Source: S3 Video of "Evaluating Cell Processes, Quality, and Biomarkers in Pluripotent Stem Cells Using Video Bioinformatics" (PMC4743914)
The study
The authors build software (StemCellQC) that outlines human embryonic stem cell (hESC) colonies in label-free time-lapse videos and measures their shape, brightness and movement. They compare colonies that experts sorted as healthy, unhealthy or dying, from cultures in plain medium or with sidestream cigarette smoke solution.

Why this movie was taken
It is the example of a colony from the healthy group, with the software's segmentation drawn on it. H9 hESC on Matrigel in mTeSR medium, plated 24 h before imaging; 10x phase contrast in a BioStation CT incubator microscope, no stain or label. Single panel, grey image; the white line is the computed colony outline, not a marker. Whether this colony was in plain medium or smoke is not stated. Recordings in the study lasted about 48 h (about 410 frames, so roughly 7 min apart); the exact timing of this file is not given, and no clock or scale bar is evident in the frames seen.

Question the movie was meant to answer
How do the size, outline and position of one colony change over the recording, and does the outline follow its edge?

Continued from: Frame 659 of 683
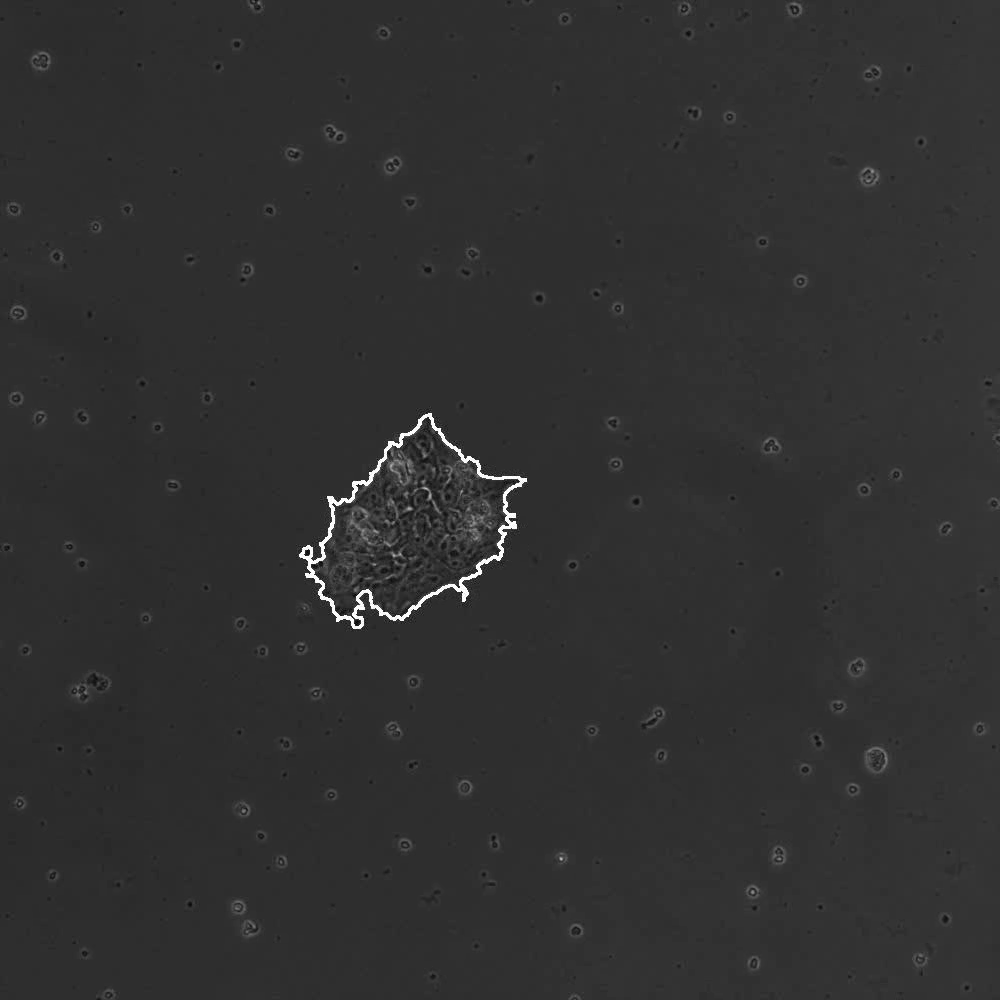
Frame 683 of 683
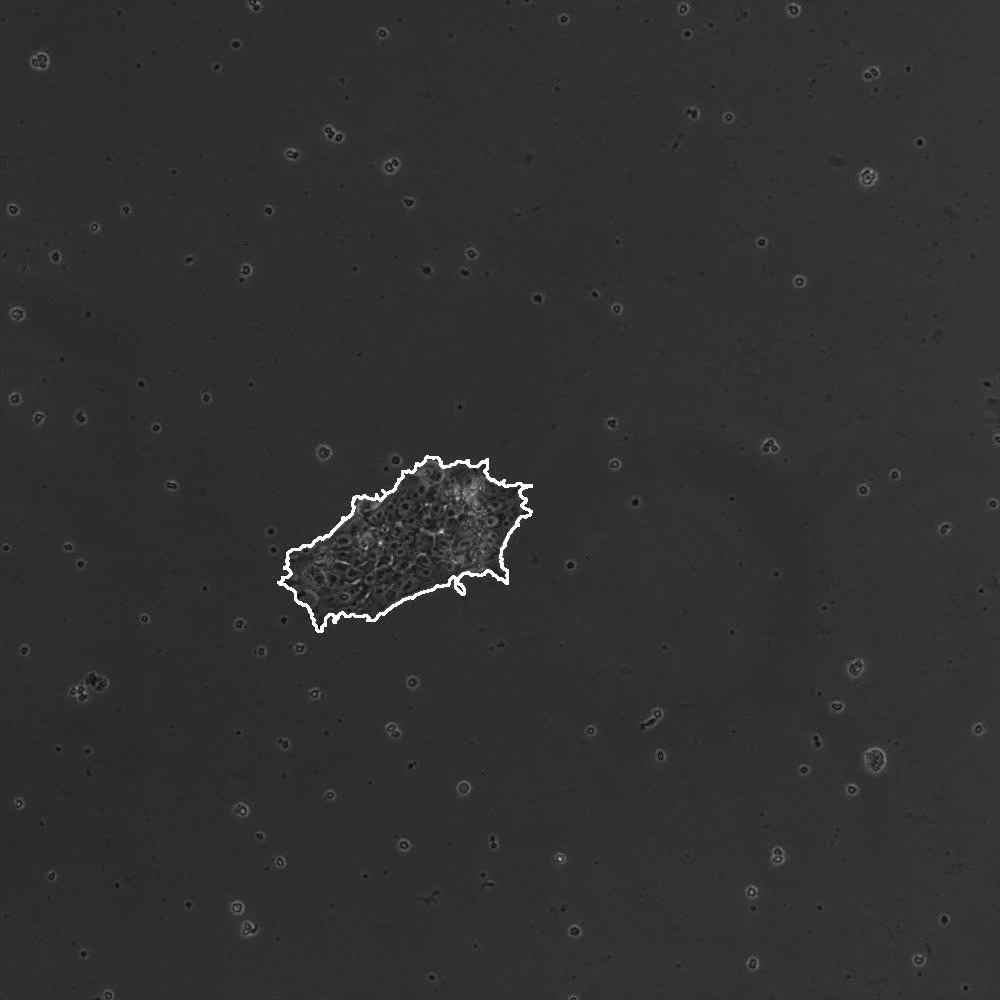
The colony finishes the lengthening it had begun, then swings its long axis flatter, travelling little. Its upper tip briefly re-extends beside the right-hand spike, with a concave edge between them, then both blunt as the upper rim sinks. The lower-left end reaches outward to a sharp point, which by the last frame has broadened into two corners while a new one appears at the lower right. Integrin adhesions at both ends probably now carry the myosin tension after the upper ones fail.

A round body emerges from the upper-left flank as that edge draws in, and then moves away from the rim, so the colony has probably shed a loosely attached dead cell or debris it had overrun. A second body is exposed on the same side. Granular patches remain, brightest at the right end, which is probably thicker.

The footprint is nearly unchanged and no division is resolved: the movie ends with a cohesive sheet still remodelling. The outline follows it well, apart from loops that briefly enclose the departing bodies.

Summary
Cells in a hESC colony are joined, probably by E-cadherin, into a contractile sheet that probably grips Matrigel through integrins; in other hESC colonies traction concentrates at the edge and points inward (PMC4585749). Rim protrusions compete for traction; when myosin tension breaks weaker adhesions, corners snap back and the sheet slides toward those still holding. Times are frame numbers; the file's frame rhythm fits about 410 recorded frames, so one number is probably about 4 min.

The colony starts as a small three-cornered sheet (1), crawls by extension and release (by 59), hauls in two round bodies, then rounds into a disc (123). It respreads, rounds and moves again (209), touches a neighbouring cluster without merging, and flattens (277). It then re-polarises repeatedly with little net progress (277–465). From 465 to about 617 it slides persistently toward its lower side, with a broad front and tethered rear, enlarging sharply and overrunning round bodies. It finally releases its tethers, turns its long axis and sheds a round body (617–683). The main sheet stays cohesive throughout.

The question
The colony's footprint shrinks to about two thirds in the compact states (near 110–125), peaks at about 2.9 times its start near 545, and ends about 2.4 times larger. The steepest rise, near-doubling from about 490 to 545 (probably about 4 h), comes with a dimming interior, so it is mostly spreading, too fast for division alone. Yet the final sheet looks no thinner than the first, so added cells are probable over the whole recording; no division is resolved. Its shape cycles among triangle, disc, star, oval and elongated sheet. It wanders far, yet ends only about half its starting length from its origin.

The outline follows the main edge well, so size, shape and position are answered clearly. Edge accuracy is partly answered: loops around debris (1, 277) and cluster inclusion (209, 285, 525) inflate perimeter and sometimes area. One colony cannot define "healthy".

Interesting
1. The colony alternates between multi-cornered spreading and fast compaction (59–209), then moves more persistently, though not faster, as it enlarges (465–617): net travel is about 0.8 of its path, against about 0.25 before (123–465). In other hPSC colonies, including H9, average persistence falls over the first day and stays low (PMC11595361). Larger sheets may coordinate traction better; the change is clear, the size link a guess. Traction microscopy with low-dose blebbistatin, across colonies of different sizes, would test it; strong myosin block makes hESC colonies lose adhesion (PMC4585749).

2. Round bodies leave the matrix and ride on the sheet (65–83, and from 589), one of them shed by the colony itself at about 257. The lower-left cluster is overrun (605–617), and another body leaves near the end (671–683). A dark piece at a spike tip is even left behind and rejoined (229–239). Hauling and shedding are clear; engulfment is not shown. Labelled apoptotic bodies, a pH-sensitive dye and confocal stacks would separate these fates.

3. Bright slits open between interior cells and persist after corners release (525–683), beside granular patches. They could be strained junctions, rounded mitotic borders or small lumens; confidence is low. Live E-cadherin, ZO-1 and histone reporters, plus a caspase dye, would distinguish them and show whether the patches are dying, and would count divisions directly.

